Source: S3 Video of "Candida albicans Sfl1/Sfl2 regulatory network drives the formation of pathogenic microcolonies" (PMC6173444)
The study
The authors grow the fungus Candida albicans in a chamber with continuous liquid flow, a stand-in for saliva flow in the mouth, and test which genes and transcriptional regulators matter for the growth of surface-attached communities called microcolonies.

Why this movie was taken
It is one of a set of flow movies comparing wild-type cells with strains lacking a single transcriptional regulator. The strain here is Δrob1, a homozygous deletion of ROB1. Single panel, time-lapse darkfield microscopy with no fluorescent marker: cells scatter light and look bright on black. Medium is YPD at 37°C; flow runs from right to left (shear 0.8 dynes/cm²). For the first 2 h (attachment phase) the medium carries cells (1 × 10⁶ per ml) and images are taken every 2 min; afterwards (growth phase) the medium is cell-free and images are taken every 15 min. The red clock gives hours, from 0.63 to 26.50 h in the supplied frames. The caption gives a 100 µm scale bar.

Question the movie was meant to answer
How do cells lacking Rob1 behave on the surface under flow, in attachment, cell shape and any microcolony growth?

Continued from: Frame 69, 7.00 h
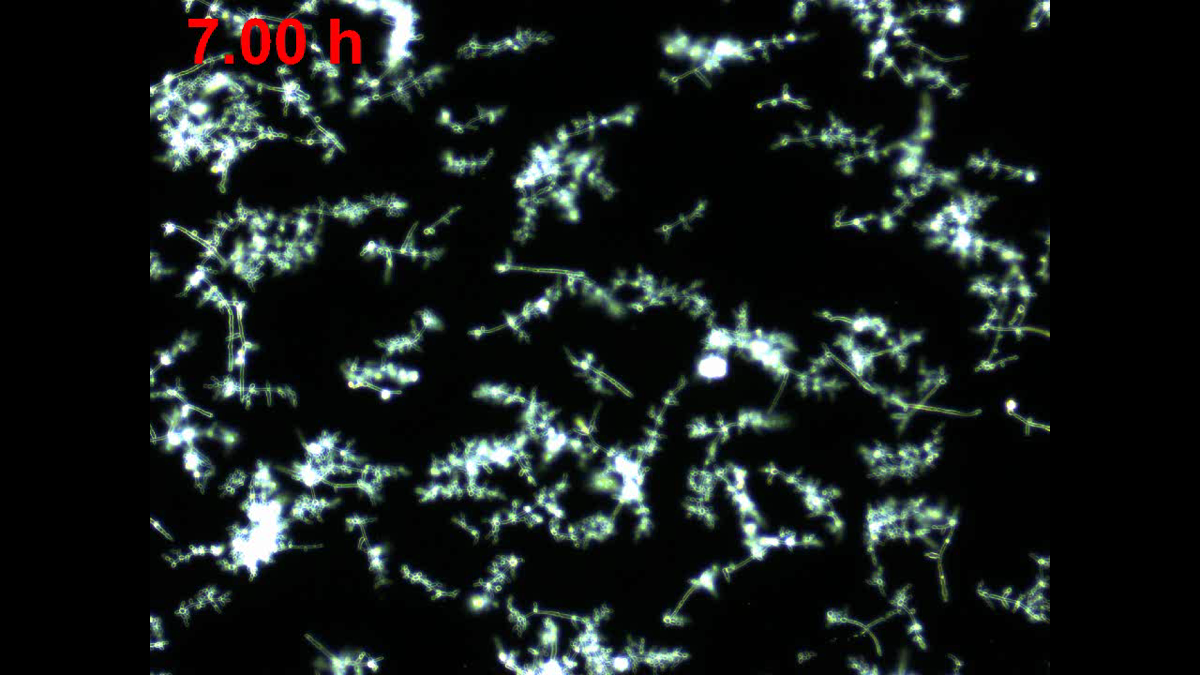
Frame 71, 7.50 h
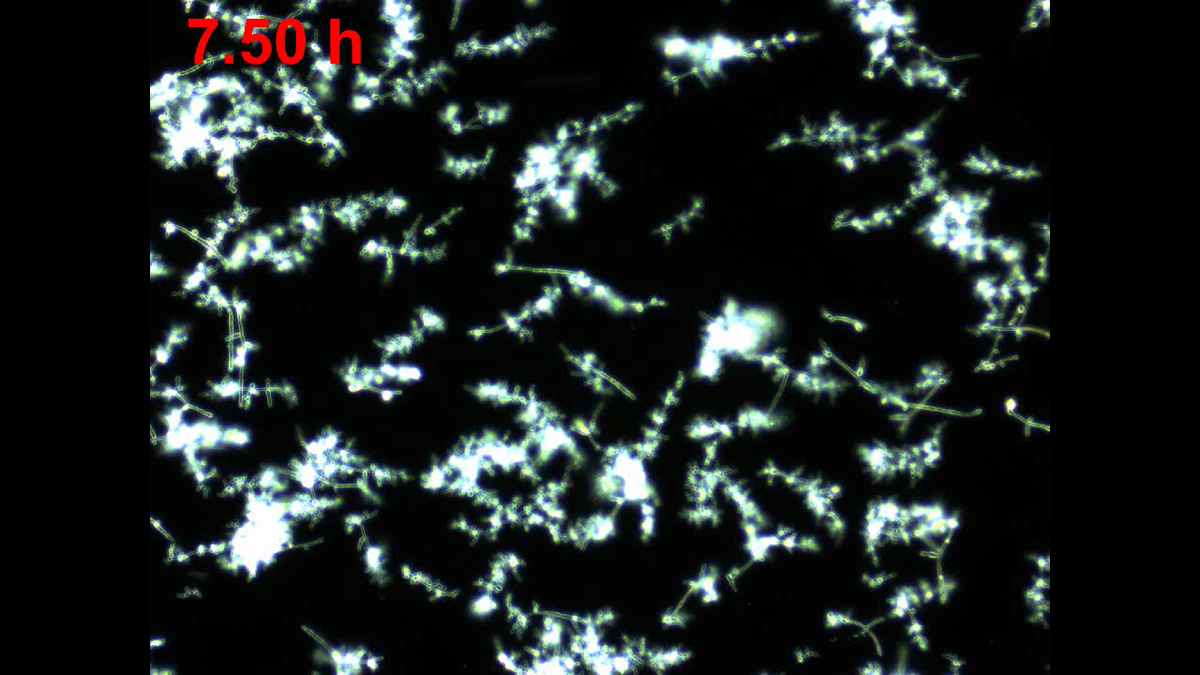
Surviving Δrob1 filaments are already regrowing after the 7.00 h shedding, supporting the idea that the anchored layer can reseed biomass. Their lateral cells fill in along most chains, and the cluster just below the centre thickens, as does the lower-left one, probably by continued budding or branching.

The sharpest gain looks like redistribution. Between 7.25 and 7.50 h, a mesh right of centre is stripped to a short filament, while the cluster directly downstream swells on its upstream side into a dense, blurred mass. It probably snagged the released cells, although the transfer itself is not seen. The compact clump beside that cluster no longer stands apart, so it was probably folded in or replaced.

Weak links persist. The central looped mesh first loses its connecting chain by 7.25 h, then most of its remaining cells, leaving a few filaments. Some small groups disappear almost entirely, so anchorage to the surface probably fails too. Neighbouring chains hold their positions, which points to local failures rather than another field-wide disturbance.

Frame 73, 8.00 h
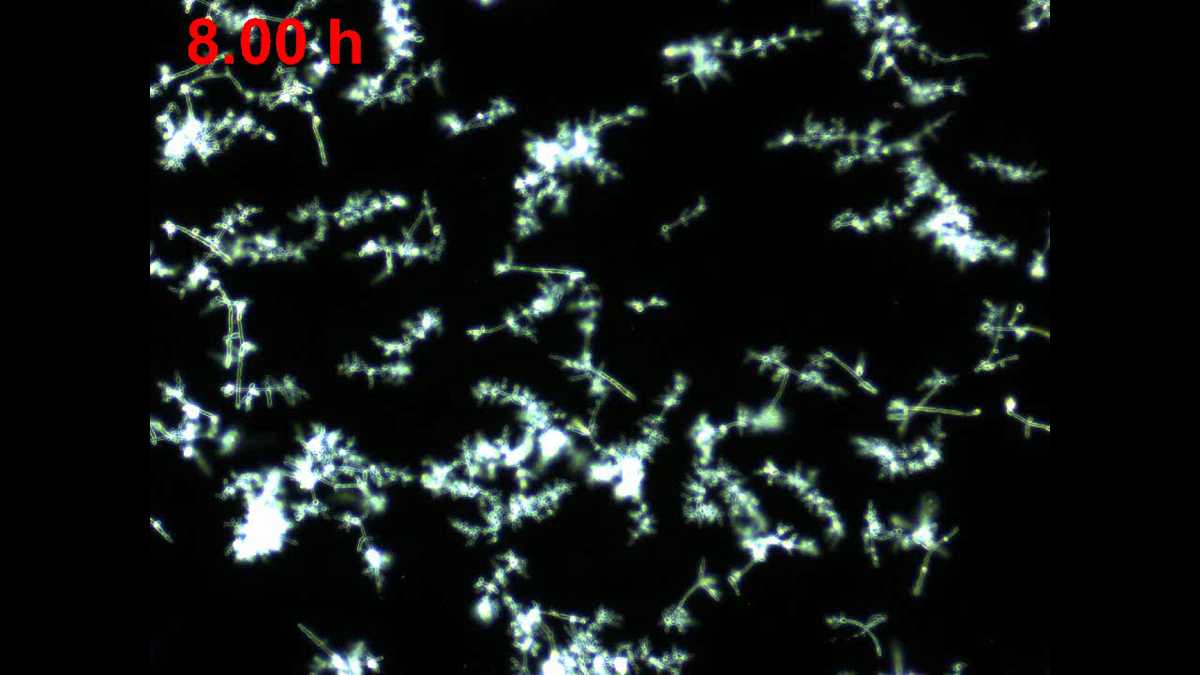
Cells lacking Rob1 have undergone another broad shedding, only an hour after the last. Lateral growth continued to 7.75 h with mostly local losses. By 8.00 h the dense mass right of centre is gone, leaving bare surface where it sat, so its swelling at 7.50 h was brief accumulation and its anchor failed too. The upper-left and top-centre clusters lose much of their bright cores, while several small groups vanish. Such synchrony again suggests growing piles near their load limit, perhaps tipped by a flow disturbance; cell-free inflow cannot replace the losses.

Many stripped chains stay in place, studded with short lateral cells, so the anchored layer can still regrow. Near the centre, a filament loses its upstream arm while a chain newly hangs across the flow to a lower filament, probably a broken arm that swung and snagged. The lower-left and lower-central clusters resist best, perhaps through more surface bonds.

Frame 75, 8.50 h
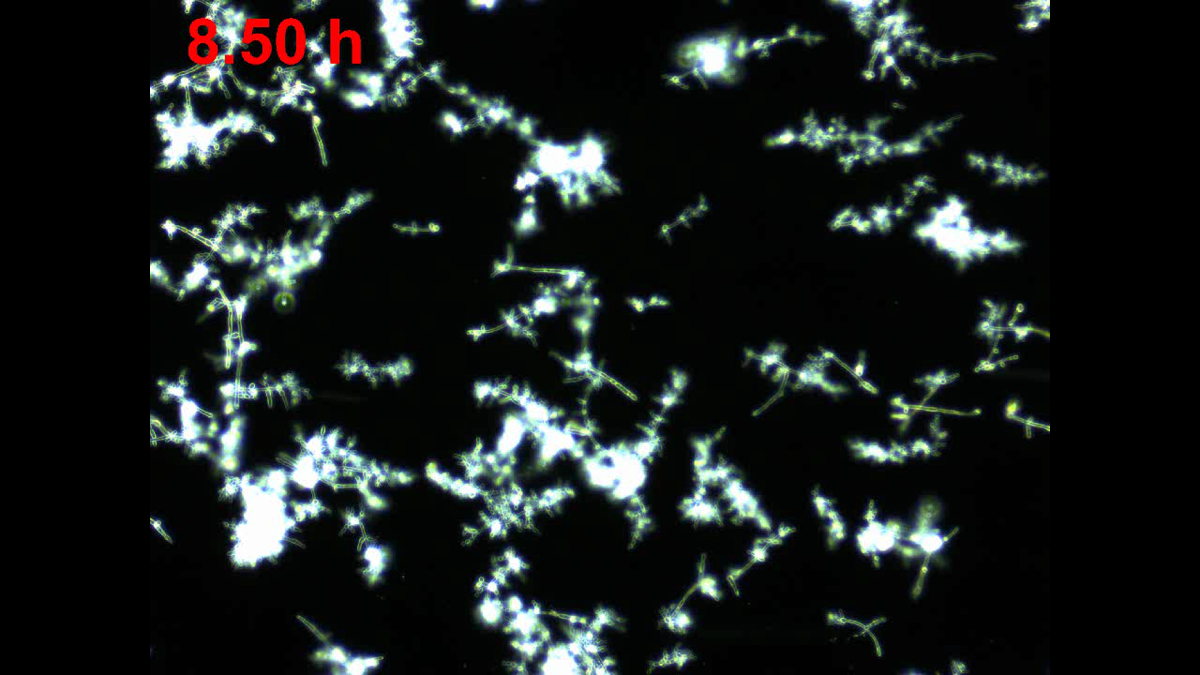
Δrob1 cells are consolidating in a few clusters again while weak links keep failing, so the 8.00 h shedding gives way to patchy loss and regrowth. The upper-middle, central and lower-left clusters become denser, and the top-centre one regains a raised core, probably by lateral growth plus capture. A pair of lower-right groups brightens sharply between 8.25 and 8.50 h, too fast for budding alone.

One group left of centre shows how anchorage fails. It is stripped by 8.25 h to a single short arm lying across the flow. By 8.50 h this arm has pivoted around the rounded cells at one end and trails downstream, so it is held mainly there. The mesh downstream loses a chain but gains blurred, raised material, perhaps snagged from above.

The upper-middle cluster loses its upstream arm as a new chain bridges it to the group downstream, possibly that arm swept over. Right of centre, a blurred raised mass at the upstream end of a chain grows longer by 8.25 h and is gone by 8.50 h, and the tip of a filament that had reached into it now lies further downstream, as if released.

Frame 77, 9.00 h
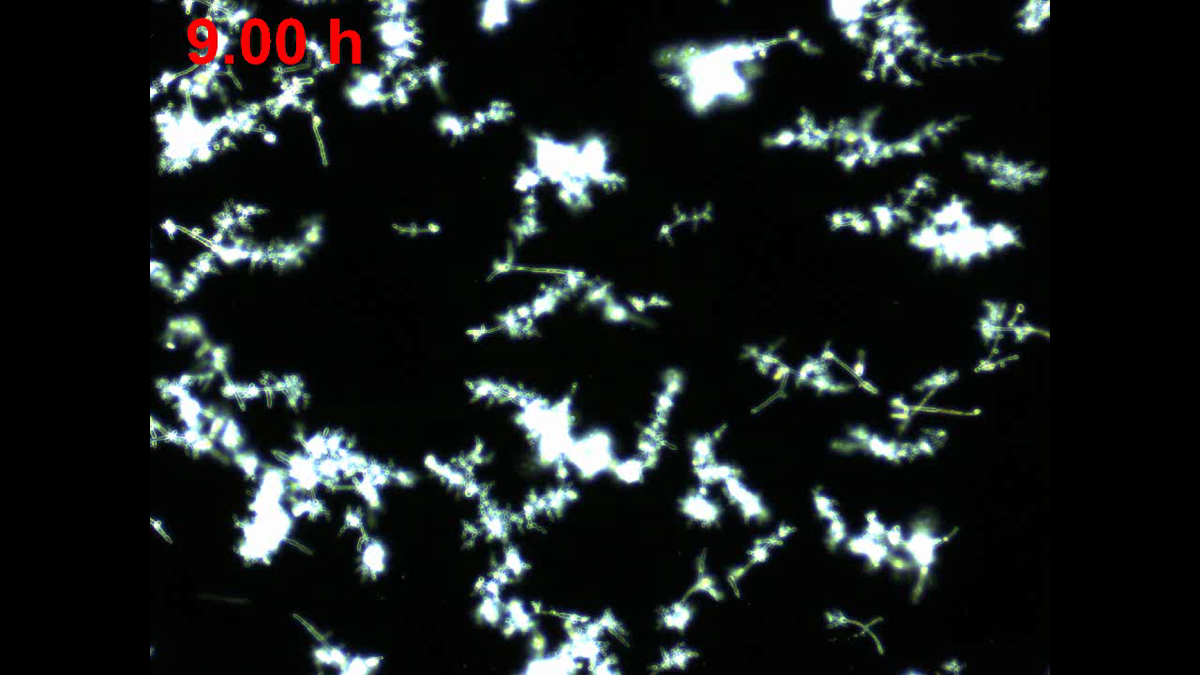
Δrob1 biomass is collecting in fewer, denser clusters as the weaker connections between them break. The top-centre cluster enlarges at both 15 min steps, nearly doubling in area by 9.00 h while its dense core more than triples. That is too fast for division alone, so it probably also snagged drifting cells. The lower-right pair fuses, the central clusters form a more continuous band, and the upper-right cluster fills in, probably by lateral growth and folding.

Links fail first. By 8.75 h the chain joining the upper-middle cluster to its downstream neighbour has parted, and the left-hand mesh has lost its raised blurred material, so that was only briefly held. The chain hanging across the flow near the centre also loses its lower filament.

By 9.00 h anchors fail too: a side-branched group left of centre vanishes whole, just after its upstream end thickened. Nearby, the paired filaments disappear and a blurred chain now trails downstream from their lower anchor, probably swung round that point. Even the resistant lower-left cluster narrows.

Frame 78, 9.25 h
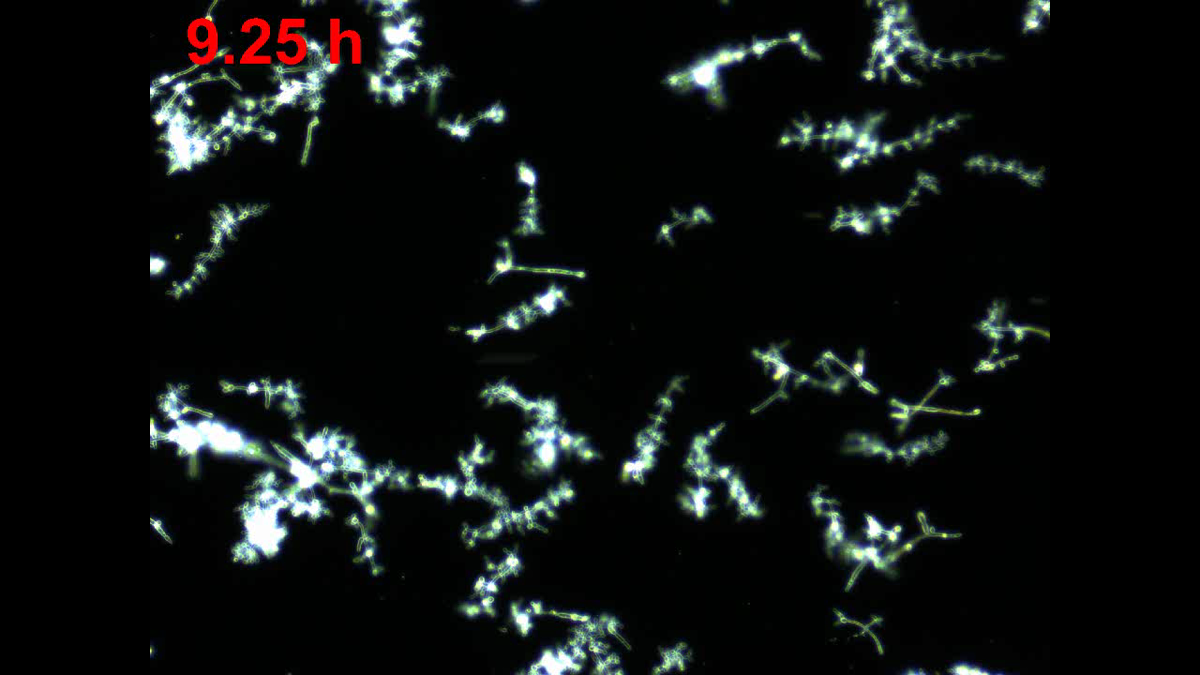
Δrob1 cells have undergone another broad shedding, losing most of the biomass they had concentrated by 9.00 h. The top-centre cluster collapses to a chain with a compact core, so its doubling was brief accumulation rather than consolidation. The upper-middle cluster leaves only a short knobbed chain, the central band breaks into separate chains, and the dense upper-right cluster disappears down to bare surface. Faint streaks between groups are probably released cells still being carried past.

Many anchored filaments stay put and keep their lateral cells, so bonds within the piles again fail most, probably as drag on the raised mass exceeds cohesion. Anchors fail too: an isolated filament left of centre vanishes, and another in the upper left swings its free end downstream around its upper attachment.

The lower-left region resists best. Its dense core persists, and a compact elongated mass appears just above it, too quickly for growth alone, so it was probably snagged or folded from neighbouring chains. A flow disturbance remains possible.

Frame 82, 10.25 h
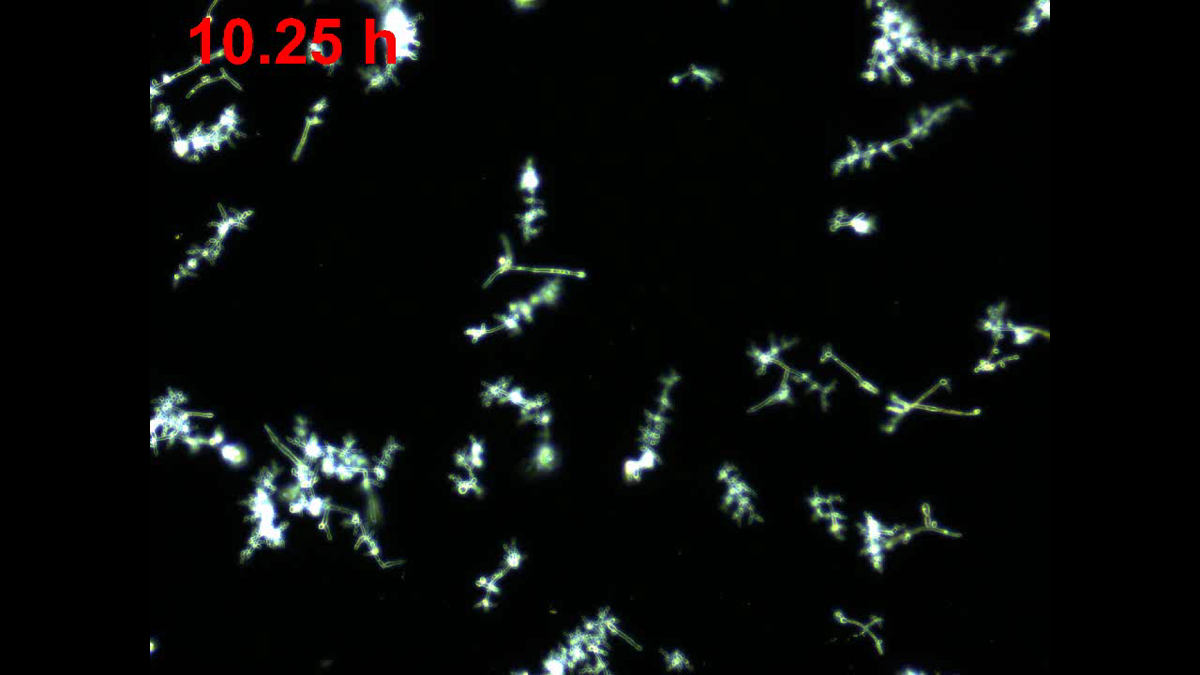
Loss exceeded growth over the hour in the Δrob1 population, mainly in two steps. By 9.50 h the left-hand links and several small groups have gone, and the top-centre chain loses its compact core, leaving a short fragment that stays small. Losses then roughly balance growth until another wave at 10.25 h, when bare surface separates the survivors.

One group near the centre shows a sequence of failure. A dense raised mass builds at its upstream end by 9.50 h, then by 10.00 h a similar mass lies downstream, caught on the neighbouring three-armed filament. By 10.25 h it is gone, while that filament has not moved. It was probably swept over on a tether that later parted. Anchors also fail: a long side-branched chain below shrinks to a fragment by 10.00 h, then disappears.

Growth has not stopped, since the group right of centre thickens until 10.00 h before losing its downstream arm, and the upper-right corner cluster regains a dense core. The lower-left core thins after 10.00 h, so its resistance was only relative. Some long filaments remain nearly bare, perhaps because drag strips off their daughters.

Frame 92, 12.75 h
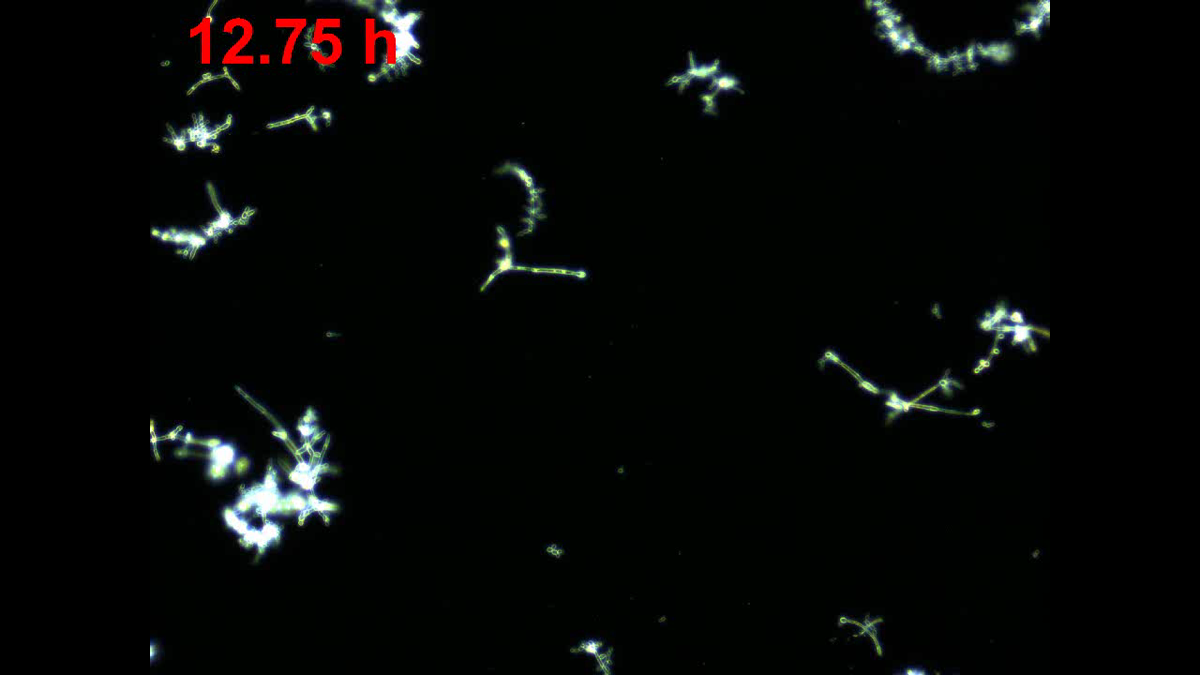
The Δrob1 population is now losing its anchored layer as well as its raised cells, which weakens my 7.00 h view that surviving filaments would reseed biomass. Growth thickens several groups until 10.75 h, but by 11.00 h many are gone down to bare surface. Others follow by 12.00 h, including the upright chain near the centre and most of the lower-central cluster. The group below the three-armed filament gathers a dense raised mass, still there at 12.50 h, then vanishes whole by 12.75 h, consistent with drag outgrowing its anchors.

Long, sparsely branched filaments survive best, probably because they lie flat with little drag. They barely lengthen, but they are not inert: the lower-right one carries small daughter cells at its mother end that come and go, so growth there is probably stripped off as it forms.

The lower-left cluster sheds its upstream arm by 12.00 h, then compacts as its two parts join, probably by folding plus growth. The top-centre group abruptly gains an aggregate by 11.00 h and keeps much of it. By 12.75 h a few yeast-like cells dot the bare surface, probably daughters released upstream that resettled.

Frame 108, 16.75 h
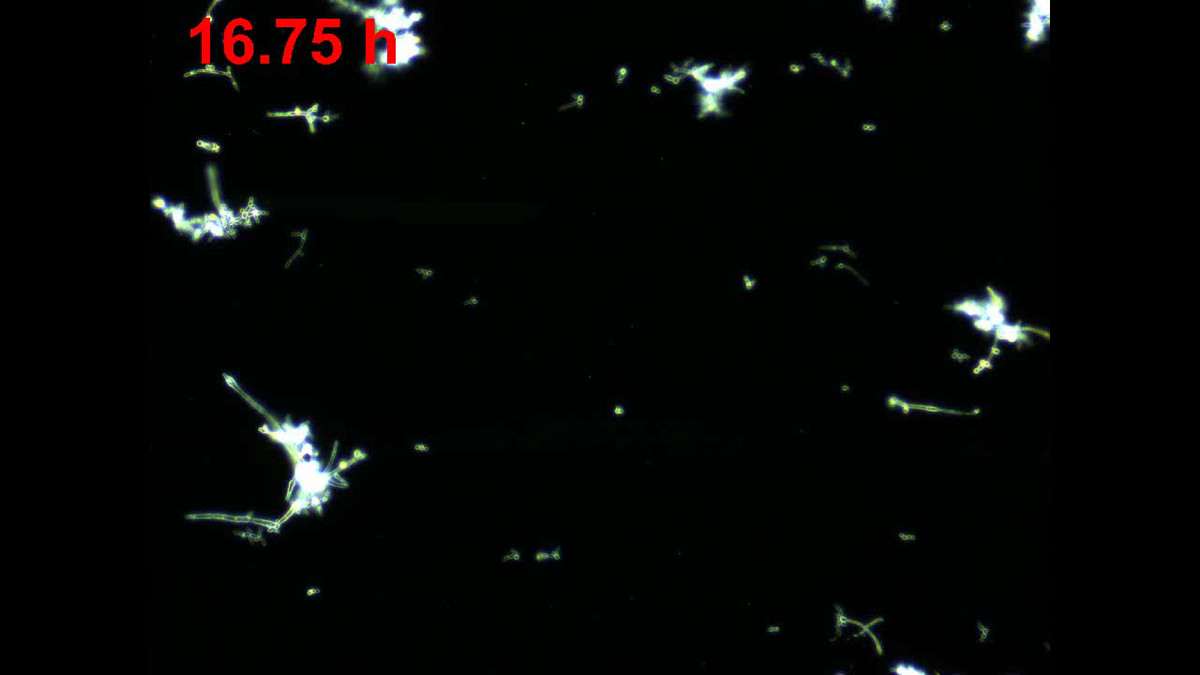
Δrob1 cells are now recolonising bare surface even as older anchored groups fail. Small yeast-like cells and pairs become more numerous, especially by 16.75 h. With cell-free inflow they are probably daughters shed upstream. Some are transient, but one below the upper-left cluster extends a thin filament between 14.75 and 16.75 h, so late settlers can still start polarised growth.

Loss among the older groups continues. The three-armed filament vanishes whole by 14.00 h, the curved chain beside it by 14.50 h, and most of the upper-right arc by 15.50 h. The long right-hand filament sheds a crossing branch by 13.50 h and its downstream half by 15.50 h. I had suggested that long, flat filaments survive best; these losses show they are only relatively protected, and their anchors can still give way.

The lower-left cluster sheds its raised downstream lobe in stages by 15.50 h, leaving a dense core with a side filament that later lies more nearly along the flow. That core and the top-centre and right-edge clusters then brighten gradually, consistent with continued lateral growth on the few lasting anchors.

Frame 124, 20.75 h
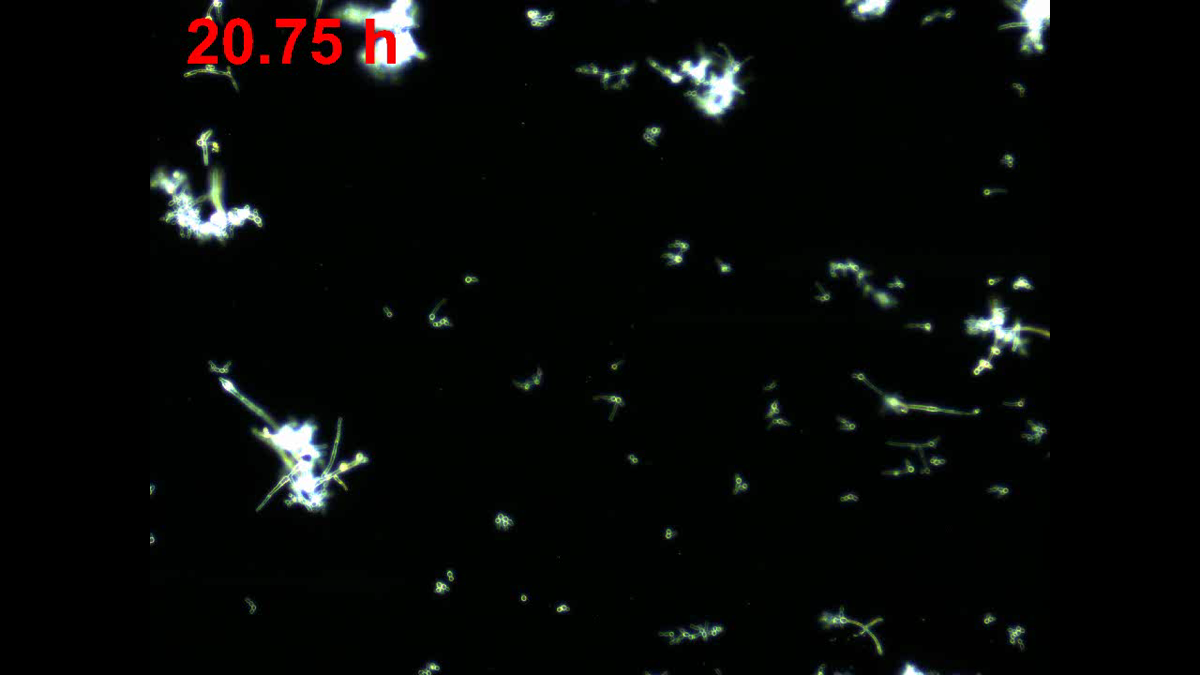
Recolonisation of bare surface accelerates in the Δrob1 population, probably because growing clusters upstream release daughters that reattach. Small yeast-like groups become much more numerous from 18.75 h, mainly in the upstream half. Many are replaced or lost between frames, so their hold is often brief. Others stay and grow: spots near the lower edge become a continuous chain by 20.75 h, and several settlers carry short filaments. One older small filament below the left-edge cluster gains a bright knob by 18.00 h and vanishes by 18.75 h.

The lower-left cluster loses its long side filament and part of its core by 17.50 h, but two remaining filaments then lengthen gradually and its core refills, so polarised growth persists in some older groups. The top-centre and left-edge clusters thicken, while the branched filament upstream of the left edge disappears between 19.50 and 20.00 h.

One settler shows how new and old cells join. It lands just downstream of the sparse right-hand filament by 20.00 h and grows a tube upstream until it reaches that filament's downstream end by 20.75 h. The older filament itself does not lengthen.

